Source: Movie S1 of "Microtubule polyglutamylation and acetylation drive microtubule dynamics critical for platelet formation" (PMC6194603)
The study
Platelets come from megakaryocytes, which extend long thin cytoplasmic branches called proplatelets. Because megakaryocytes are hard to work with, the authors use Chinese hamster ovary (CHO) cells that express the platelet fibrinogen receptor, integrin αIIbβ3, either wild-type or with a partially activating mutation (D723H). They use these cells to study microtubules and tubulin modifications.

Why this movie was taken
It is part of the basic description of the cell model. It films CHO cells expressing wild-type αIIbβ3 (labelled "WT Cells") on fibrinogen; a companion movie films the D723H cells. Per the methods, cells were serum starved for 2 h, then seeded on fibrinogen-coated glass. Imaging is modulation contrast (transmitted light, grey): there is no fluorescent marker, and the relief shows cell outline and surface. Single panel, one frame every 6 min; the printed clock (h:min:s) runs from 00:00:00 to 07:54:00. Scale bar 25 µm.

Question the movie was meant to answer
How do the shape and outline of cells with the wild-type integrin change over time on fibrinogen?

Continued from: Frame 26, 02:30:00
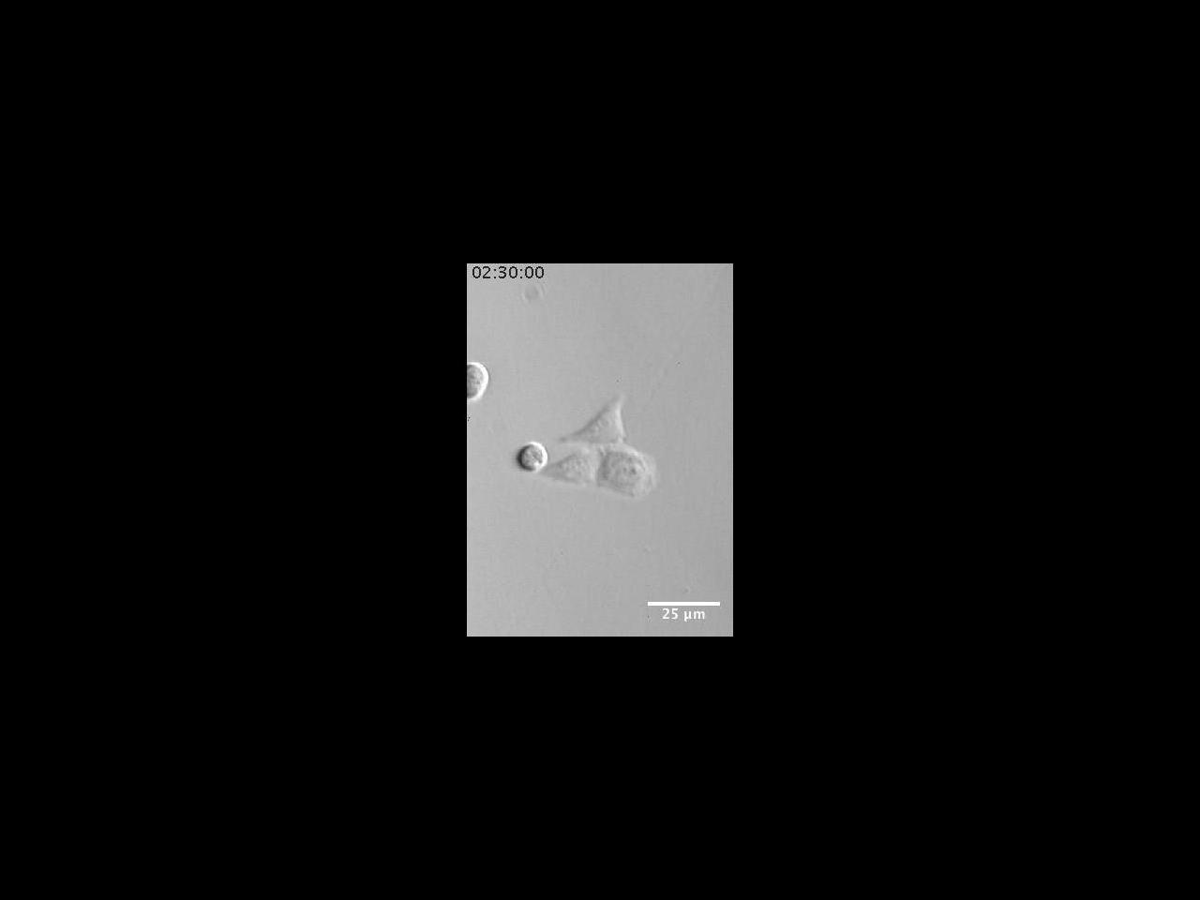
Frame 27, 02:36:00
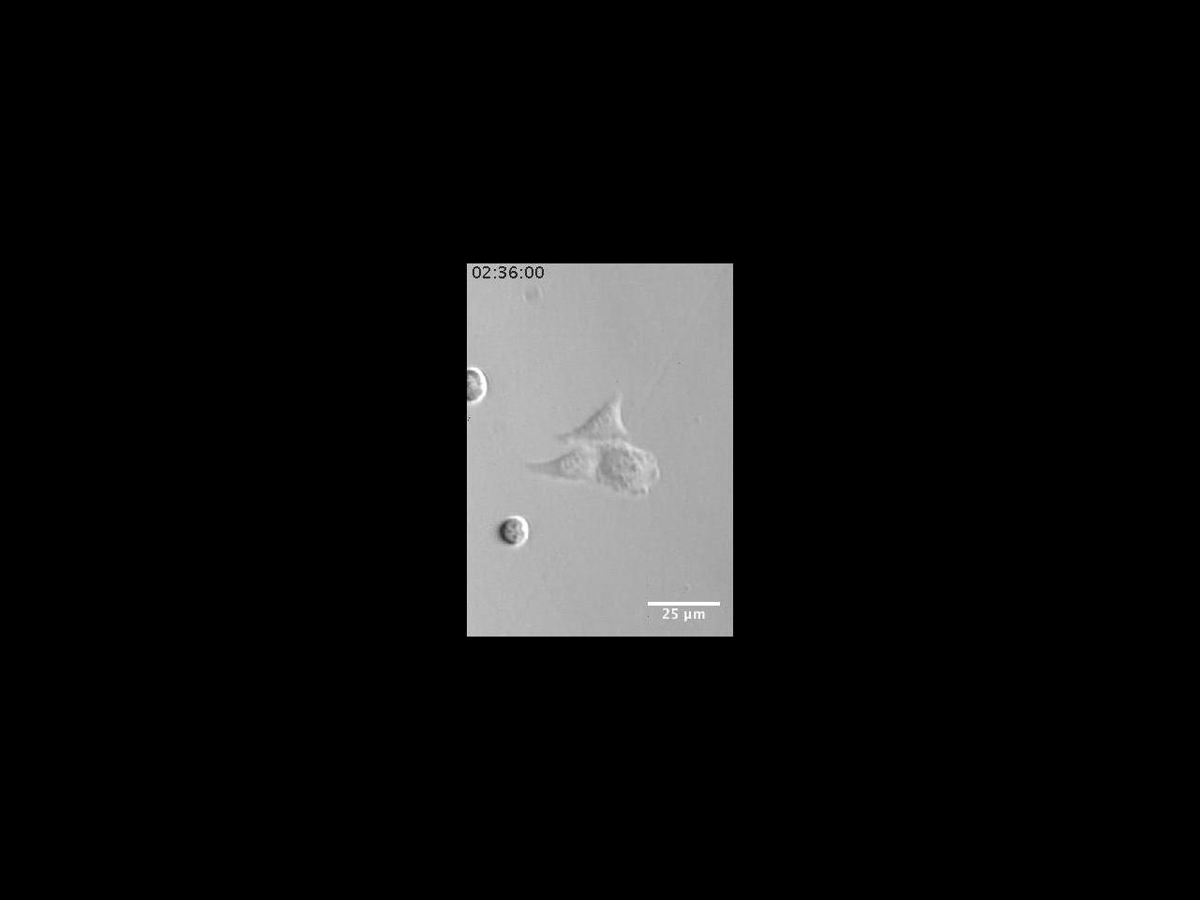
The daughters keep their tapering form while the older cell's surface becomes active again, so the three touching cells are not settling in step. With the drifting round cell gone, the sister shows a thin, smooth arm reaching away from its neighbours, making it about 24 µm long. Its visible tip lies about 5 µm beyond the previous one, but that stretch was under the round cell, so part of the arm may already have existed. The arm's concave upper edge and the granular mound behind it suggest an anchored tip under tension, with nucleus and organelles probably kept in the body. Microtubules may extend into it, but it is still a broad-based taper.

The upper daughter's tip and corners hold within about 1 µm, supporting stable anchorage.

The older cell again carries coarse knobs, probably blebs or ruffles, for only about 1 µm of outward gain. Its earlier quieting was therefore brief.

The small round cell moved about 27 µm, which again fits drift rather than crawling.

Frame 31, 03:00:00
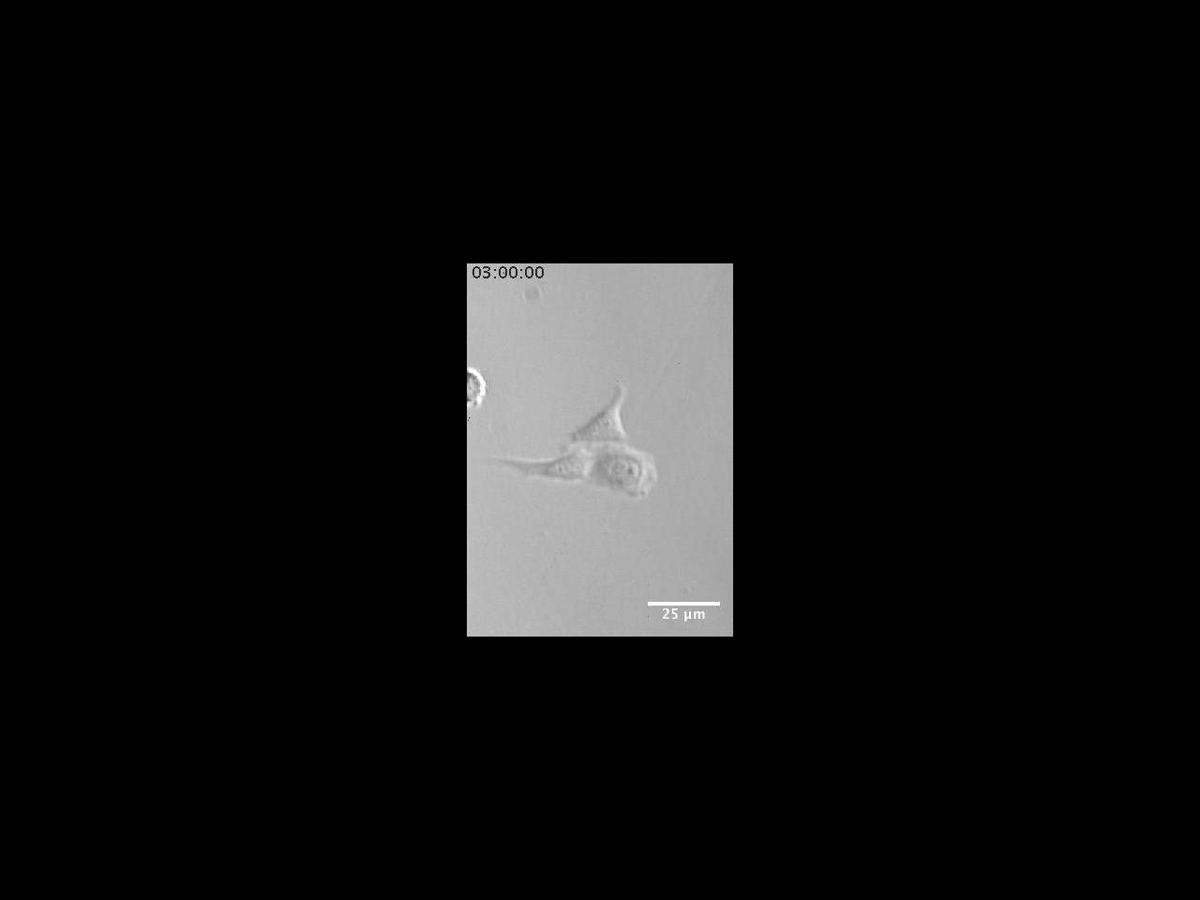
The daughters now polarise more convincingly, each committing to one main extension. The sister's arm advances about 12–13 µm in 24 min, in uneven steps, while its granular body barely moves, so the cell lengthens to about 34 µm rather than crawling as a whole. The arm's end is blunt at 02:48, then thins to a faint tip, suggesting that cytoplasm is drawn into a narrow process as actin extends and integrins anchor the leading end. Microtubules probably support the shaft. A tapered, branch-like arm can thus form with the normal receptor, though one unbranched process is not a proplatelet.

The upper daughter loses its second point, which turns ragged and retracts about 5 µm, mostly after 02:42, so that anchorage was less stable than I inferred. Its main tip gains 3–4 µm over the same period, consistent with redistribution of adhesion and tension toward one end.

The older cell smooths centrally, revealing a probable nucleus with a nucleolus-like spot, as flattening would allow; its margin still ruffles without polarising.

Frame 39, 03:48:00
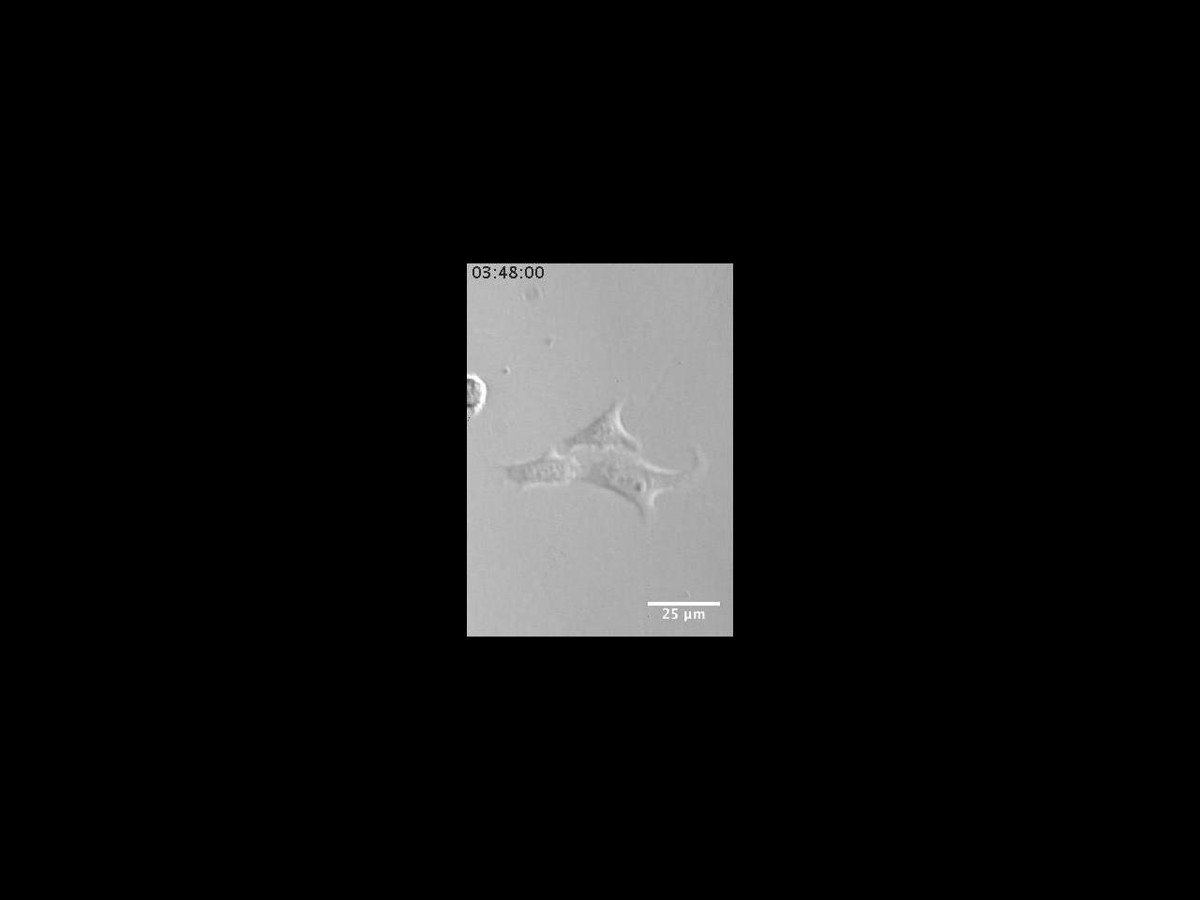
The older cell finally polarises, while the sister spends its long arm by moving its body into it. From the older cell's free edge, a thin spike at 03:06 grows into a tapered arm, gaining about 15 µm by 03:30 before slowing as its faint tip bends sideways. A second corner extends about 8 µm, the nucleolus-like spot shifts roughly 5 µm toward it after 03:18, and the cell's edges become smooth and concave, as expected when anchored points resist contractility. Actin probably drives this slow growth, with microtubules entering behind.

The sister's arm sprouts a side lobe at 03:06 and becomes a broad, ragged end by 03:18. Its granular contents then shift several µm into the former arm, leaving the cell about 26 µm long with only a fine thread ahead. Myosin pulling against forward adhesions could do this, so the arm led a short migration rather than becoming a proplatelet.

The upper daughter's tip wavers, ending about 3 µm shorter, while a corner lengthens about 5 µm along the older cell. It therefore holds more than one extension, and my claim that both daughters had committed to one was wrong.

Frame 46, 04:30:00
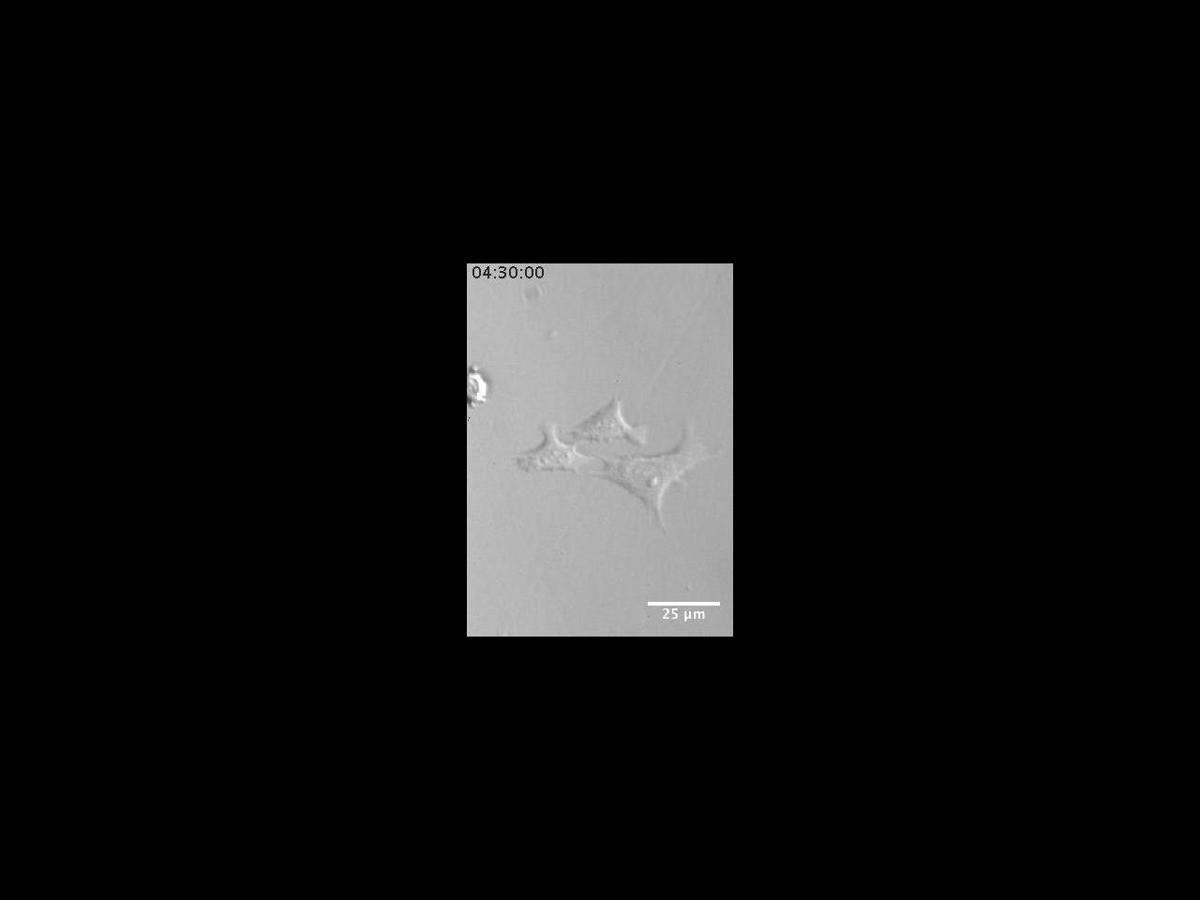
The older cell now migrates away from the daughters. A ruffling margin beneath the upper daughter, probably its own, lasts until about 04:00, then withdraws; by 04:30 a cell-free gap separates them. Its probable nucleolus shifts about 3–4 µm toward the free side. The lower corner lengthens about 8 µm into a fine arm by 04:06, while the curled arm broadens into a thin fan from 04:18. This fits an actin-driven front pulling against fibrinogen-bound adhesions while myosin strips the opposite edge. Contact-driven repulsion could contribute, though chance would look similar. A thin, flat sheet still links it to the sister; its owner is unclear.

The sister changes direction: its old thread disappears, that end draws back about 3 µm, and a side bump present since 03:48 grows roughly 7 µm, fastest after 04:18. The "short migration" I described therefore lacked persistence. The upper daughter keeps its tip. Its corner toward the sister lengthens about 4 µm, touches her bump by 04:12, then draws back by 04:30, while the opposite corner spreads into a small fan.

Finer granules at 04:30 partly reflect refocusing. These cells exchange short arms rather than building lasting, proplatelet-like branches.

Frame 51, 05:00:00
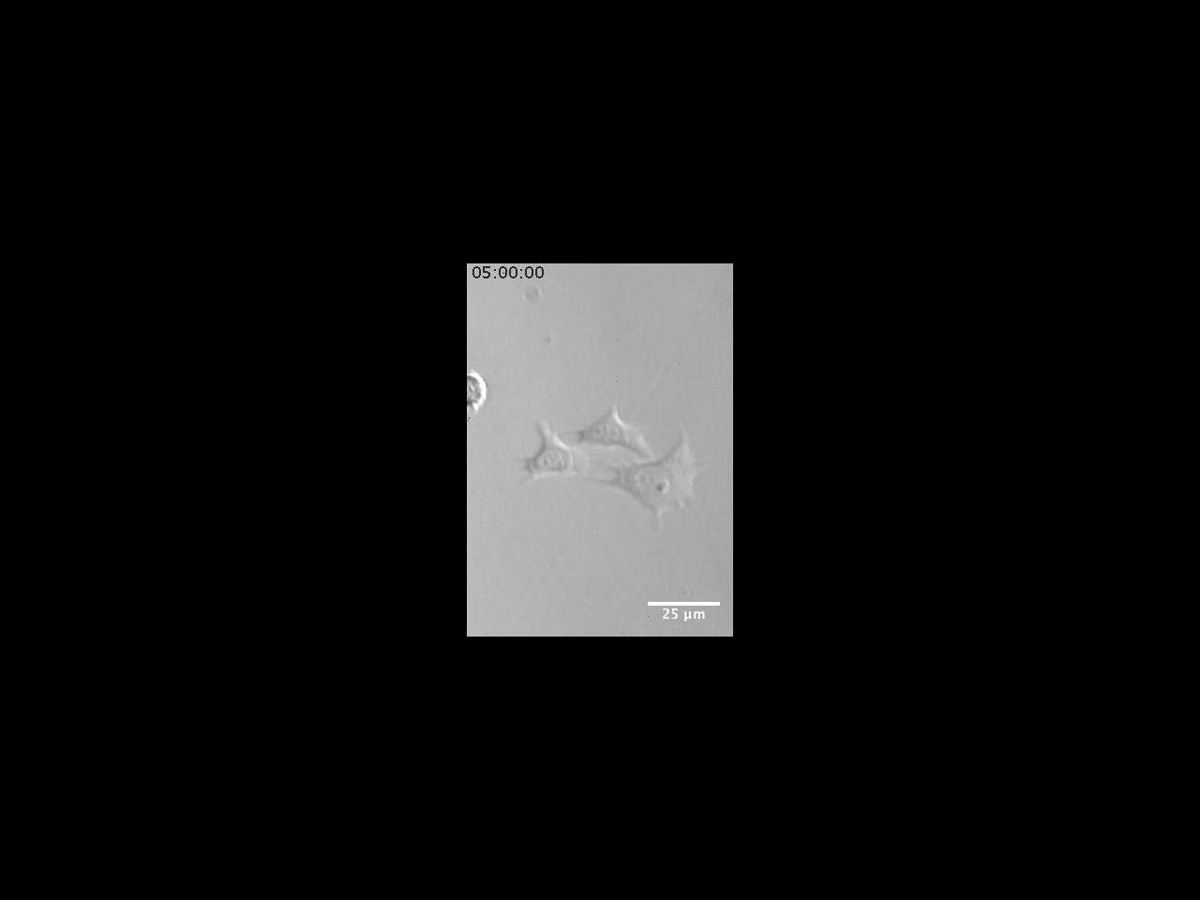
The older cell has turned its two arms into one broad leading edge, making its migration more convincing. Thin, spiky lamella fills the concave edge between the arms, advancing by up to about 8 µm there, while the lower arm's tip shortens. Actin networks between anchored points probably drive this, with small bundles forming the spikes. Its probable nucleolus moves about 4 µm forward; the spot's switch from bright to dark at 05:00 is a focus effect.

Behind it, the linking sheet thins into a streaky band from 04:42, probably remnants of lamella and retraction fibres still held by adhesions, so the rear is not yet free. The sister puts out a rounded lamella beside it by 04:54, suggesting that both cells contributed to the sheet. Her side arm lengthens about 3 µm as her outer end withdraws about 3 µm.

The upper daughter's small fan becomes a tapered corner that meets the older cell from about 04:48, while her opposite corner retracts about 2 µm. This renewed contact weakens my suggestion of repulsion, since neither cell visibly recoils.

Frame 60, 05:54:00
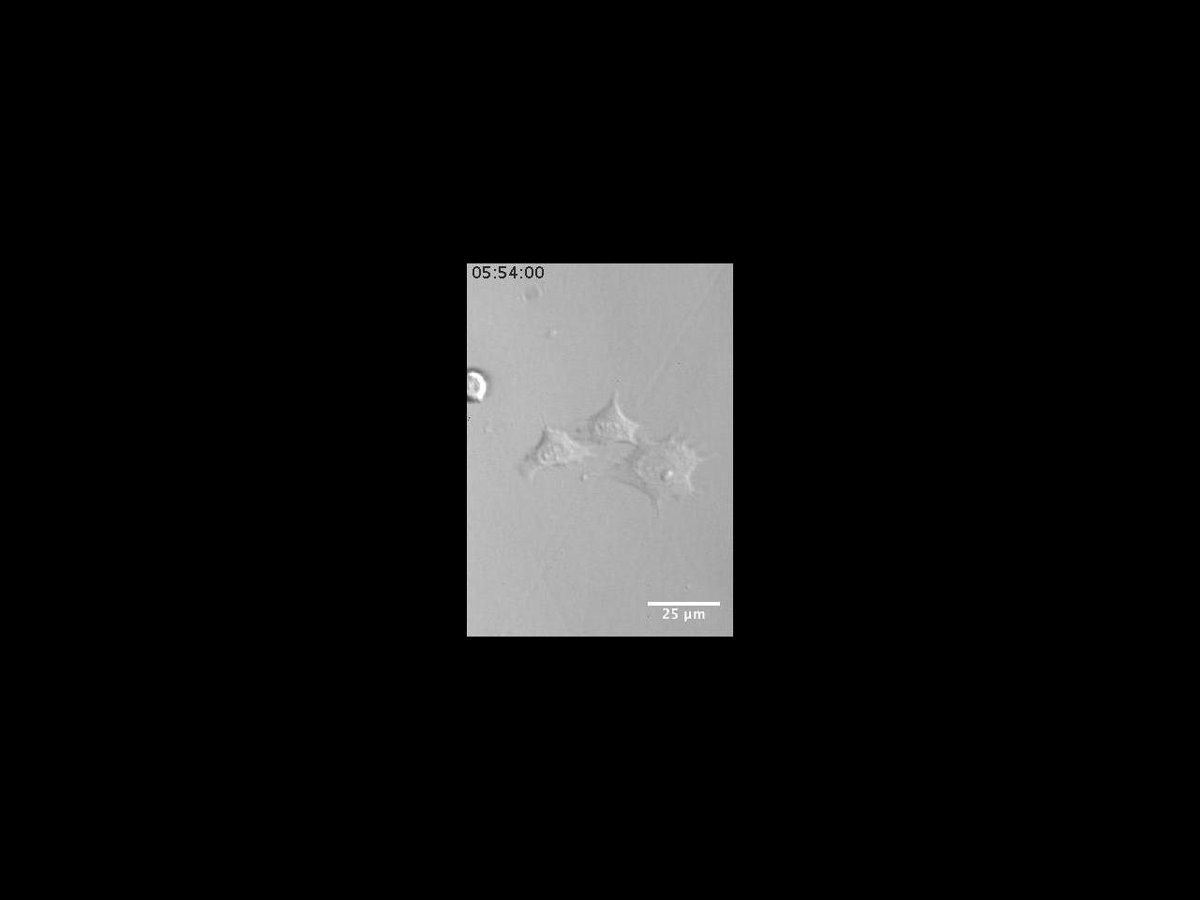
All three cells again trade one extension for another, and none keeps a stable front. The sister's side arm lengthens about 3 µm until 05:24, then its thick part withdraws roughly 7 µm from 05:36, leaving a fine thread, probably a retraction fibre. A blunt lobe grows at her outer end from 05:36, so loss and regrowth overlap, as if adhesion and actin assembly were being redistributed within one cell.

The older cell's upper arm bends by 05:24 and then collapses into a spiky margin. Its broad front and its nucleolus-like spot hardly advance, so the migration I called convincing has stalled. Its rear narrows to a tapered tail pointing at a small bead from 05:12, still held back on the sister's side. Its spikes now splay around much of the free edge, suggesting separate actin bundles in a weakly polarised cell.

The upper daughter's tip gains only about 2 µm. Her corner on the older cell shortens roughly 7 µm, while by 05:36 her opposite corner has spread about 3 µm toward the sister; its faintness at 05:54 is a focus effect. Extensions here still form and retract without branching into proplatelet-like processes.

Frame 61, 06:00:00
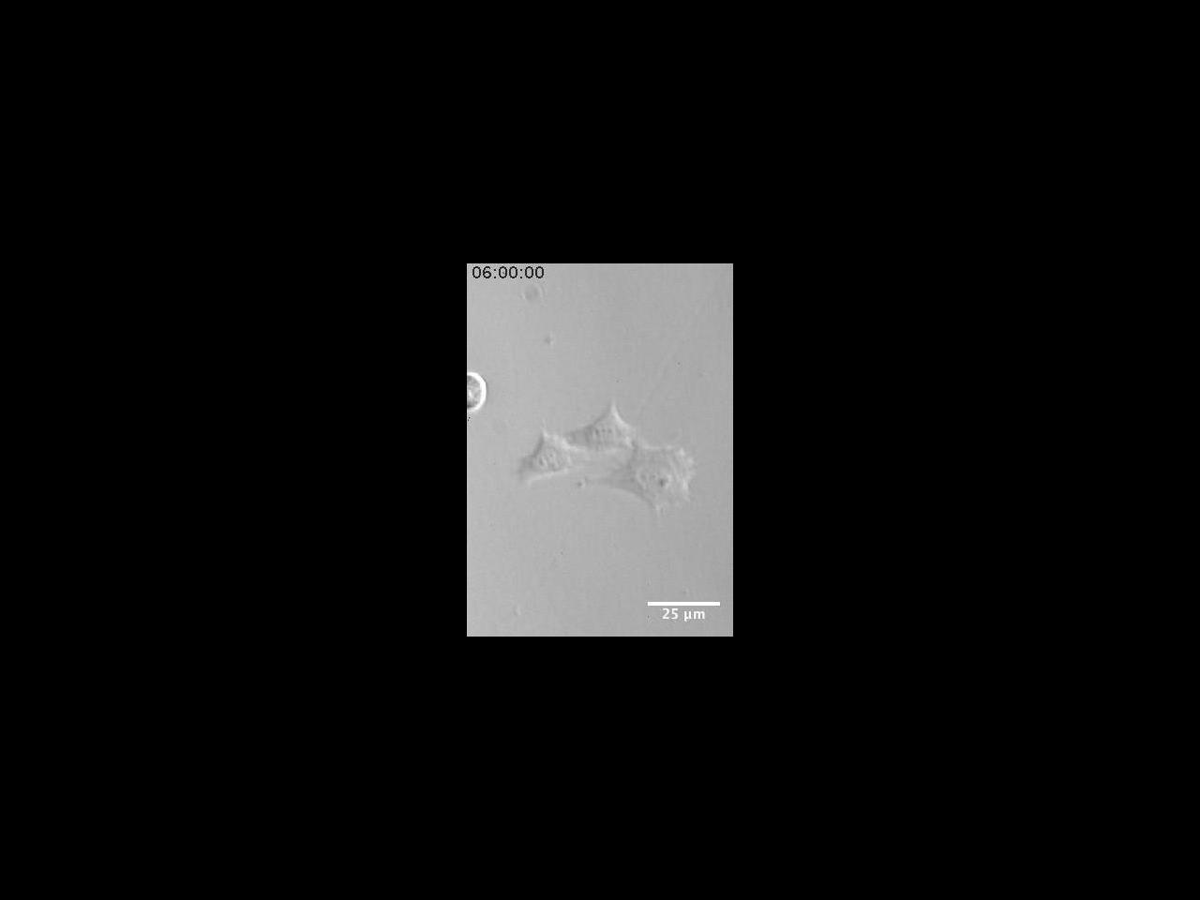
None of the cells clearly changes shape in these 6 min; most of the apparent change comes from a refocus together with a shift of the whole field by about 2.5 µm. The upper daughter's low wedge toward her sister looks broader than at 05:54, but it reaches only as far as it did at 05:48 in the same focus, so it has been held rather than newly spread. A wedge kept for this long suggests some integrin anchorage at that corner, and her opposite tip holds too.

The older cell keeps its nucleolus-like spot in place within about 1 µm once the shift is allowed for, so its migration remains stalled. Its lower arm holds within about 2 µm, and its longest side spike is no longer visible, but fine spikes are easily lost to focus. Faint streaks still span the space toward the sister, so the older cell's rear is probably still tethered there.

